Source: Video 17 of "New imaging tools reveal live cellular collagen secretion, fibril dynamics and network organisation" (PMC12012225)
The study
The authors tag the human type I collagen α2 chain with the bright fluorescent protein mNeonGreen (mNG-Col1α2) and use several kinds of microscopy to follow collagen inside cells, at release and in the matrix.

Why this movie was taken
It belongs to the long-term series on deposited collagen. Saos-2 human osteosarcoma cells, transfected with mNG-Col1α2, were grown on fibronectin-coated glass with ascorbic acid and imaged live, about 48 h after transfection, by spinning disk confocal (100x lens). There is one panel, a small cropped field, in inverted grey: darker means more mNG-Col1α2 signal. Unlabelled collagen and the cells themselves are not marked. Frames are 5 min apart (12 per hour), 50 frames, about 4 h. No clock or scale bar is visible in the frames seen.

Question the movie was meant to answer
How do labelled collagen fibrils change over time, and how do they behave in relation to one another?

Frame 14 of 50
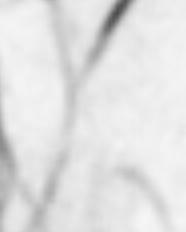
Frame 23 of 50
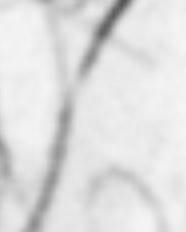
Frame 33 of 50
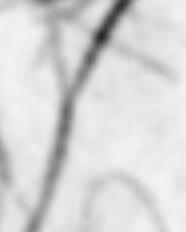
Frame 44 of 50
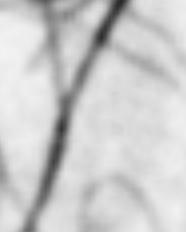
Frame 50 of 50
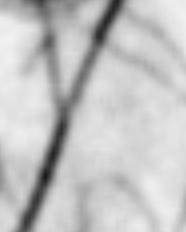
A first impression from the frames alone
Added collagen signal spreads along the stem as a directional front. Seen: the inner stem strengthens first (about frame 34), then the middle, then the outer stretch by frames 45-50, while the crossing point stays nearly in place. Inference: a directional spread along an already visible fibril is more informative than uniform thickening. It could be a fibril growing alongside an older one, propagating lateral association, or a moving cell depositing collagen as it passes.

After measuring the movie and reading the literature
New collagen grows outward along an older fibril
In one filmed event, after two glowing collagen fibrils met, extra collagen signal appeared first near the meeting point and then further out along the fibril already there, which the paper's own movie caption describes as one fibril growing along the other.

Cause first: no test in this file can tell growth of a second fibril from accretion on the same one or from axial sliding. That needs two colours or bleached marks, and a membrane marker for a passing cell. What follows is one stem in one movie.

Two collagen fibrils grow toward each other, meet and make a fork. The reader saw extra signal later spread outward along the stem. The order is real. After registration, the inner stretch had reached 33% of its final gain by frames 34-36 and 83% by 40-42, while the outer stretch stood at about zero and 34%. Half-rise times increase with distance (rho 0.85), a simultaneous gain never produced this in 2000 draws, and the order holds without registration (rho 0.93). A dark stretch with a visible lower end can be seen moving outward in frames 34-42.

The limits matter. Two of nine choices of comparison window lose significance, and the outer half of the stem has no resolved order under any. So inner-first is shown; a steady front to the edge of the crop is not. The gain begins at the fork at about frames 28-31, the fork slips outward late, and the stem keeps thickening behind the edge.

It is not a focus or display effect: the right arm changes by -1% and the arch by +3%, while the stem gains 64-107%.

The simplest account, about 0.7 likely, is that the thick fibril from upper right slows at the fork and then grows on over the older one. Its edge can be followed down the right arm first, and the signal added to the stem, about 690, is comparable with that in the right arm, about 850. The rough speed, 0.13 um/min with wide uncertainty, is of the order of the paper's tip rate of 0.10.

Among five other movies opened, one shows it clearly: Movie 14, with two fronts. Movie 21 is mixed and Movie 13 does not show it; two were only viewed.

The paper already says this. Fig. 9A is this field, and the Movie 17 caption states that after meeting the fibrils continue 'along the opposing fibril'. Fig. 7 plots such growth in Movie 14, and Fig. 10 draws it. Only a kymograph of this later event is added. A hint that the left arm brightens from the fork upward is weak. Sound, ordinary for this data set, and already reported.

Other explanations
Accretion spreading along the same fibril (surface nucleation and propagation), or mixed with uniform thickening, about 0.17: fits inner-first order, the unordered outer half and the late darkening; one colour cannot exclude it.
A cell or protrusion depositing collagen as it passes, about 0.06: no cell marker, so untested; against it, the gain stays on the fibril and the nearby arch changes only 3%.
Sliding or zippering of a pre-existing fibril, about 0.06: no parallel strand closes beside the stem; the fork moves only late and outward, which is opening rather than closing; the right arm does not lose signal (-1%). Axial sliding from outside the crop is not excluded, as there are no fiducials.
Focus, brightness or drift, about 0.01: references steady and simultaneous gain rejected.

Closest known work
PMC12012225 (source, opened): nearest; same phenomenon and same movie. Left as new: only a kymograph and rough speed for this one later event.
PMC2887488 (opened, passages): isolated tendon fibril seeds; growth from broken ends can propagate along the seed surface; cell-free, by electron microscopy, about 0.5 um/h tip growth, not live.
PMC12595305 (opened, passages): Dendra2-tagged Col1a2 in fibroblasts, nucleation and lengthening separated; no front along an existing fibril in the passages read.
PMC6759523 (opened, passages): GFP-collagen in bone cell cultures, assembly integrated with cell motility; no single-fibril front in the passages read.
PMC8860094 and PMC6080847: abstract openings only.

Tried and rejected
Went against the reading: single-step fits give no order; 2 of 9 window choices are not significant, and the outer half is never ordered; Movie 13's later gain is not directional, and Movie 21's highest level is not. Fixed-threshold fronts broadly agree but depend on level.
Rejected: simultaneous gain (0 of 2000 resamples; bin permutation p=0.001); focus or display change (right arm -1%, arch +3%); drift (order holds unregistered, rho 0.93). Positive control: similar half-rise measure finds the published fronts in Movie 14.

